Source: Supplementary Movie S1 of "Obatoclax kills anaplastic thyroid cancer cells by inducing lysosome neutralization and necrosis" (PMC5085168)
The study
The authors examine how Obatoclax, a small molecule designed to inhibit BCL2 family proteins, acts on mouse and human thyroid cancer cells.

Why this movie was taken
It is the no-drug control in a set of live time-lapse movies. D445 cells, a mouse poorly differentiated thyroid carcinoma line (Kras G12D; Trp53-/-), were plated in a glass chamber slide and incubated with 50 nM Lysotracker Deep Red for 30 min, and the medium was then replaced. No Obatoclax was added. Red is Lysotracker, a dye that accumulates in acidic organelles and is used here to label lysosomes; it was detected in the Cy5 channel on an inverted Olympus IX71 microscope. There is one panel and no other marker. One image was taken per minute; the printed clock runs from 1 to 41 min. No scale is given.

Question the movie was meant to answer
How does the Lysotracker signal behave over about 40 min of imaging in cells that receive no drug?

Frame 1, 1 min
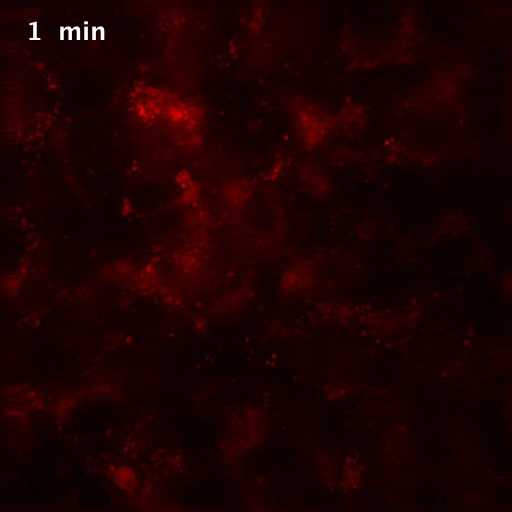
These thyroid carcinoma cells are keeping their lysosomes acidic, so Lysotracker is held in many separate puncta. The V-ATPase pumps protons into the lysosome lumen, normally to about pH 4.5-5, where hydrolases digest material delivered by endocytosis and autophagy. Lysotracker is a weak base that crosses membranes uncharged and is trapped once protonated, so its signal reports the pH gradient and the volume of acidic compartments together, and late endosomes can contribute as well as lysosomes. The dye was washed out after loading, so retention now depends on that gradient holding and the membranes staying intact.

Lysosomes crowd into dense granular clusters in some cells and are scattered singly or in short rows in others. The clusters are probably perinuclear, where dynein gathers lysosomes along microtubules, and the dark areas beside some of them may be nuclei, though no nuclear or membrane marker confirms this. The smooth haze is probably mostly out-of-focus lysosomes in thicker cells, so it should not be read as dye leaking into the cytosol. Brightness differs between cells, probably through lysosome load, dye uptake and focal depth.

With no drug present, the coming 40 min test how much signal is lost through bleaching, dye escape or light stress alone, the baseline against which any Obatoclax effect must be judged.

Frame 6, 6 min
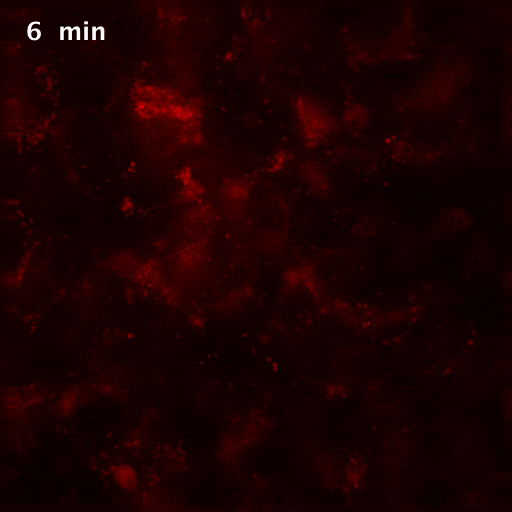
The lysosomes are being moved around inside these cells while staying acidic: most puncta shift or regroup from minute to minute, yet the large clusters hold their places. In the brightest cell, the scattered granules draw into a denser band along one side of the cluster. In a neighbouring cell, lysosomes line up along one edge from about 4 min, and elsewhere a cluster spreads into a trail that nearly meets a row of puncta. Isolated lysosomes are also displaced by short distances.

This pattern fits lysosomes carried both ways along microtubules, dynein pulling inward and kinesins outward, with frequent pauses. At one image per minute, single runs cannot be traced, and slow cell shape change or a focus shift could explain part of the regrouping.

Lysotracker remains punctate, so there is no sign of widespread loss of acidity or membrane rupture. The slight overall dimming is small enough to be early bleaching, dye escape or focus.

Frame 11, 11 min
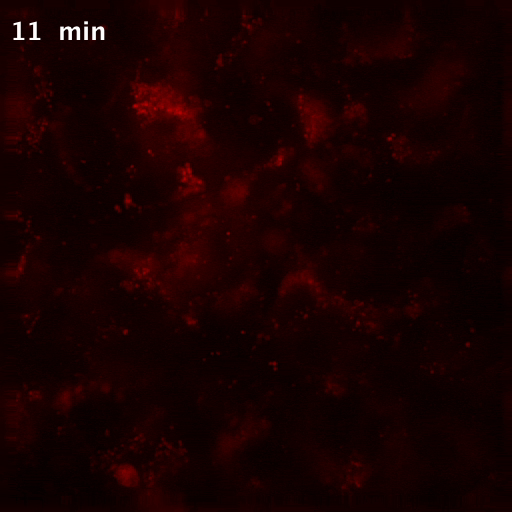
The lysosomes keep redistributing without an obvious net inward or outward shift, as expected if opposing motors repeatedly move, pause and reverse them. In the brightest cell, the dense band along one edge persists: its granules reshuffle and the brighter end dims toward the level of the rest, but lysosomes still line that edge at 11 min. That gathering has therefore lasted at least five minutes, longer than the small groups hold their shapes. The compact central cluster separates into distinct granules from about 9 min, and a short row of isolated lysosomes draws together into a tight group by 11 min.

In one cell, the lysosomes form a smooth arch over a dark rounded area by 10-11 min. They are probably packed around the nucleus, although a change in cell shape or focus could also have brought the arch into view.

Lysotracker dims modestly again, mostly in the bright clusters and haze, while single puncta remain crisp. Lysosomes are therefore still acidic and intact; gradual bleaching or slow dye loss is likelier than deacidification, though this dye alone cannot separate them.

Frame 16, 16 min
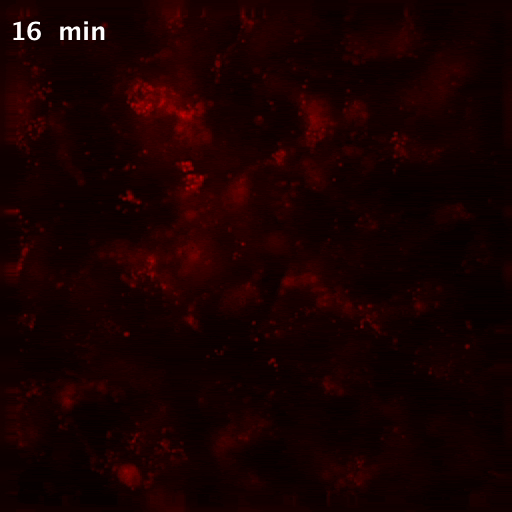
The lysosomes keep regrouping locally while staying acidic, and the clearest event is a cluster coming apart. The compact central cluster lengthens from about 14 min and by 16 min has parted into two tight groups of granules with a narrow dark gap between them. The small group beside it, compact at 13 min, loosens into a short row. Lysosomes probably adhere or pause together and are then pulled apart by microtubule motors, although a change in cell shape could also stretch a cluster.

The arch flattens along its top into a bar, but its granules still slope down beside the same dark rounded area, so packing around a nucleus remains possible. In the brightest cell the edge band holds through 15 min, and at 16 min it begins to break: its granules collect toward the two ends and the stretch between them thins. Puncta sharpen across the field then, so focus probably contributes.

Lysotracker shows little further loss over these five minutes. Untreated lysosomes therefore still hold their pH gradient, with no sign of widespread rupture.

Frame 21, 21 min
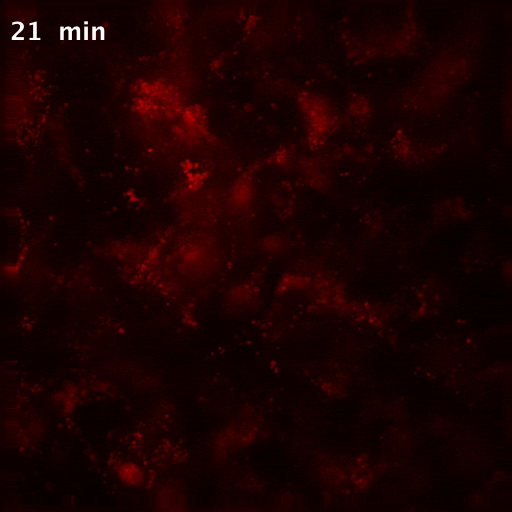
The lysosomes of the brightest cell divide into two pools. Between 16 and 20 min the stretch joining the two ends of its band thins until it is only about 60% as bright as the ends, and one end becomes a compact clump set off from the broad granular cluster. Lysosomes were probably carried toward the two ends along microtubules, although the cell may also be changing shape.

Nearby, the lysosomes that parted at 16 min come back together, so that separation was brief. The gap narrows by 17-18 min, and from 19 min the granules form one irregular, branched cluster. The loosened group beside it also draws tighter. Lysosomes probably tether or touch one another while motors tug on them; fusion cannot be inferred, because separate granules remain visible.

Elsewhere, lysosomes align into files. A diagonal row emerges at the edge of one granular cluster from about 18-19 min and persists to 21 min, while a curved string between a small cluster and a hazy patch becomes clearer. These probably follow microtubules, perhaps within narrow cell extensions, although focus could have helped reveal them.

Lysotracker flickers between frames but shows no clear further loss, so without drug the lysosomes remain acidic while they rearrange.

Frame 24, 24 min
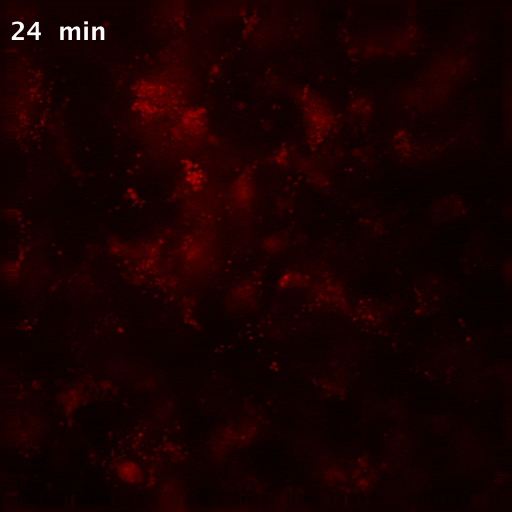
The lysosomes tighten and loosen their small groups again without losing acidity, so that clustering stays reversible. The branched central cluster holds its shape through 23 min, then draws into a more compact clump by 24 min, still made of separate granules. The small group beside it opens slightly into individual puncta over the same minute. Neighbouring groups change in opposite ways, which fits local tugging and tethering better than a cell-wide signal to gather or disperse lysosomes. In the brightest cell, by contrast, the two pools stay apart, with fewer lysosomes between them, so that separation is not a passing flicker.

The files prove temporary too. The diagonal row breaks into scattered granules by 24 min, and the curved string thins to a few puncta, probably as lysosomes move off or leave the focal plane. In the former arch, Lysotracker becomes concentrated at one end by 23-24 min, perhaps because lysosomes are gathering there.

The haze and some clusters dim, but puncta are crisp again at 24 min after a softer-focus 23 min. Changing focus or illumination, with gradual bleaching or dye loss, remains likelier than lysosomal rupture.

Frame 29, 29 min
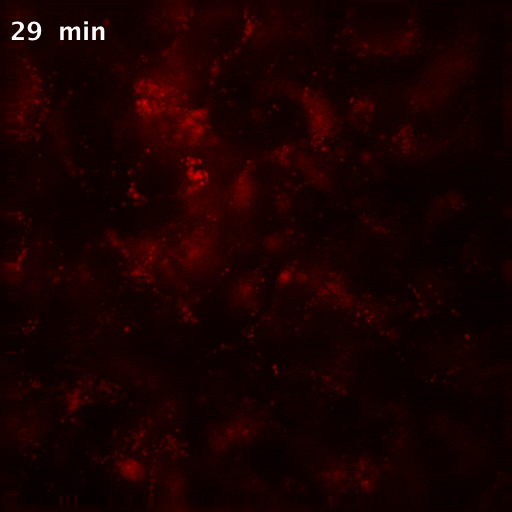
The lysosomes keep changing partners within the same clusters, and their acidity holds. The compact central clump opens again: its granules pull into an upper and a lower group by 27 min, then form a hooked chain around a dark notch by 29 min. This is the second such loosening, which supports weak, reversible contacts under motor tension, although lysosomes moving in depth could also open gaps.

The curved string that had thinned at 24 min is lined with lysosomes again by 28-29 min. A second beaded file, running from a distant group toward the brightest cell, fills in from 25 min and is nearly continuous by 29 min. Reuse of the same paths suggests lasting microtubule tracks or narrow cell extensions, with focus a possible contributor. In the former arch, the bar condenses by 28 min into a bright compact spot at one end and a fainter rounded spot beside it, while granules on the far limb stay in place. The gathering is therefore confined to the bar, unless part of it moved out of focus.

Lysotracker dims at 26 min but recovers by 27 min, which points to focus or illumination. A lasting loss of the pH gradient would not reverse so quickly across all cells.

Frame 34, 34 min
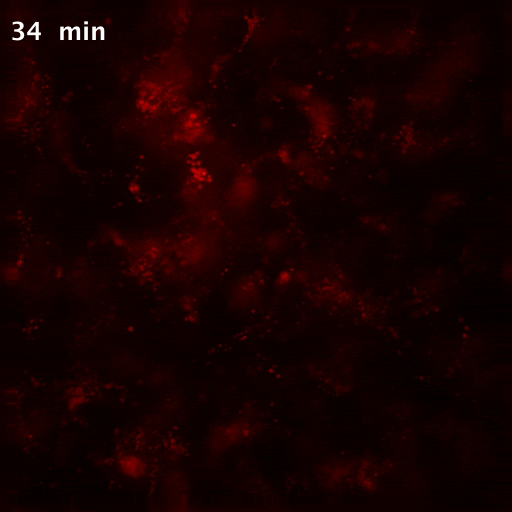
The lysosomes remain acidic and keep exchanging positions, with some now strung out into files. Between two neighbouring lysosome-rich areas near the central cluster, a faint beaded arc becomes clearer from about 31-32 min and persists to 34 min. In a darker region farther away, two short groups of lysosomes give way to a longer diagonal file. Both probably mark microtubule routes, possibly in thin cell extensions, though a focus change could also expose them.

In the brightest cell, the two pools are now at their most distinct, with the space between them about half as bright as the pools at 31-33 min. In a neighbouring cell, the lysosome-rich patch has drawn out into a crescent beside a dark rounded area by 34 min, probably as the cell reshapes or its lysosomes spread around a nucleus.

The hooked central cluster loses its notch by 30 min, stretches diagonally at 32 min, then settles as a compact lower group with a looser chain above it. The small group beside it tightens around one bright spot. This again looks like reversible contact under uneven motor pull rather than fusion. The compact spot in the former arch persists.

Lysotracker dims at 31 min and the haze stays dimmer, but puncta are crisp again at 34 min, so widespread deacidification or rupture remains unlikely.

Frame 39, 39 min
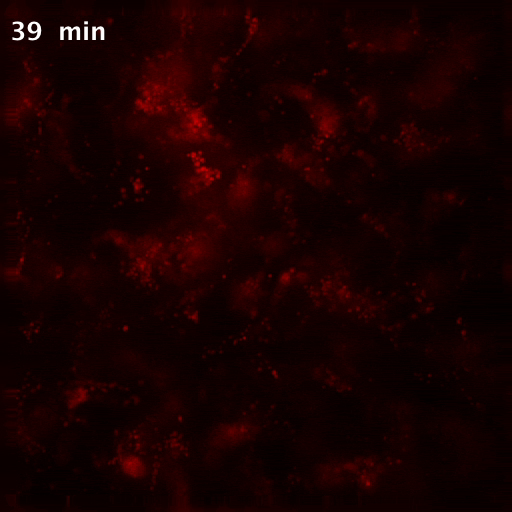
The lysosomes in the brightest cell spread back into the space between its two dense pools, while acidity holds. The gap begins to fill at 35 min, and from about 37 min granules bridge it; by 39 min a chain of them spans it, about two-thirds as bright as the pools, so the rejoining is partial. Lysosomes are probably moving between neighbouring pools along microtubules, though a shift in depth could also reveal granules already there.

The central cluster settles down: its compact lower group and looser upper chain persist, with granules only reshuffling within them, so its contacts can last several minutes. The small group beside it loosens from about 36-37 min into separate lysosomes, again independently of its neighbour. The beaded arc fades from 36 min while a loose string nearby becomes clearer at 37 min, but the distant diagonal file persists, so some routes stay occupied longer than others.

Lysotracker dims at 36 min and softens at 38 min, yet puncta are crisp at 39 min. Untreated lysosomes still retain the dye, with no sign of widespread deacidification or rupture.

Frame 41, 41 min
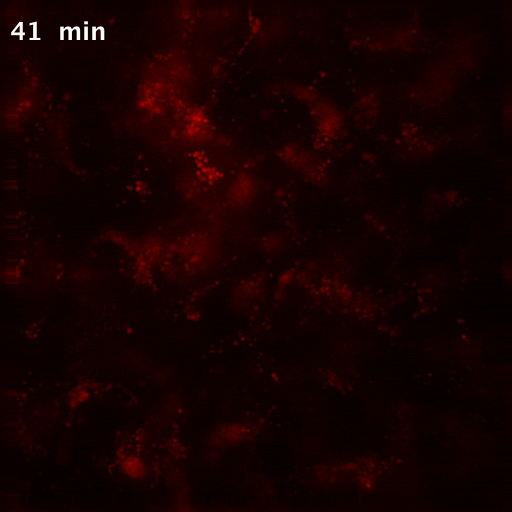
The lysosomes are still acidic and mobile at the end of this untreated run. The beaded file running from a distant group toward the brightest cell stays occupied: it thins partway along, while its granules at the near end come up to the cell's edge by 41 min. Below the central clusters, a thin oblique strand ending in a lysosome joins a small lysosome group, perhaps marking a narrow cell extension. The long-lived diagonal file keeps its line, with a few puncta now lying off it, so some routes last many minutes while individual lysosomes shift along them. The central cluster opens into a chain of separate granules by 41 min, supporting contact without wholesale fusion. In the brightest cell, granules still bridge the two dense pools.

Over 40 min, mean Lysotracker brightness falls by about a quarter, mostly in haze and dense clusters, but crisp puncta are as numerous and stand out as sharply as at the start. Without drug, the lysosomes therefore largely hold their pH gradient and intact membranes, and the modest loss is probably bleaching, slow dye escape or focus. A rapid, field-wide loss of puncta under Obatoclax, imaged the same way, could not readily be blamed on imaging alone.

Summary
Thyroid carcinoma cells trap Lysotracker in lysosomes and other acidic organelles by maintaining a proton gradient, which the V-ATPase is known to build. Throughout these 41 min the dye stays in crisp puncta, while the organelles rearrange constantly, probably through opposing dynein and kinesin pulls [PMC9452499], pauses and reversible contacts. The central cluster parts at 16 min, rejoins by 19-21 min, compacts at 24 min, hooks around a gap at 29 min and ends as a chain of granules at 41 min. In the brightest cell, lysosomes hold a band along one edge from about 5 to 15 min, divide into two pools between 16 and 20 min, are most separate at 31-33 min, and partly bridge the gap again from 35-37 min. In another cell, the top of an arch seen at 11 min condenses into a bright spot by 28-34 min, with granules remaining on its far limb; the spot dims and lengthens by 41 min. Some files appear and disperse, while others keep their line for 10 min or more, probably along microtubules or in thin extensions. Neighbouring groups change independently, without an obvious field-wide shift inward or outward. Focus and cell shape changes could contribute to any single event.

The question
Without drug, the Lysotracker signal persists for the whole recording, with modest dimming and continual redistribution. Mean brightness falls about 23% from 1 to 41 min, but the contrast of the brightest puncta is unchanged and their number does not fall (about 620 detected at the start, 680 at the end). The dips at 26, 31 and 36 min recover, as focus or illumination changes would. The movie answers clearly that there is no widespread, abrupt signal loss, and so gives no sign of general deacidification or rupture. It answers only partly how stable acidity is: bleaching, dye escape and a small pH rise cannot be separated, and rupture of a few lysosomes could be missed. It says nothing by itself about Obatoclax, but it makes the companion movie readable: in Lysotracker-loaded cells given Obatoclax (Movie S4), the same measure finds puncta falling from about 400 to 15 and mean brightness by more than half over 40 min, well beyond the loss here, although those cells also change shape and blur. In ovarian cancer cells, Obatoclax accumulates in lysosomes and raises their pH [PMC4780728].

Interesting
1. One large, smooth, rounded Lysotracker body persists from 1 to 41 min among small granules. It could be a swollen acidic vacuole or autolysosome, or a rounded, perhaps dying, cell out of focus. Persistence is certain, identity is not. Confocal stacks with LAMP1, a membrane marker and a viability dye would tell.

2. Central lysosomes repeatedly separate and regroup (16, 21, 24, 29, 41 min) without evident wholesale fusion. They may be tethered, perhaps through HOPS, or merely share a crowded track. Confidence in regrouping is fairly high, in tethering low. Imaging every second in three dimensions, with HOPS knockdown or nocodazole, could separate these.

3. In one cell beside a dark rounded area, a compact lysosome-rich patch becomes a crescent by 34-41 min. The cell may be reshaping, or lysosomes spreading around its nucleus or along a neighbour's edge. Confidence is moderate for the change, low for the cause. Nuclear, membrane and microtubule labels would help.

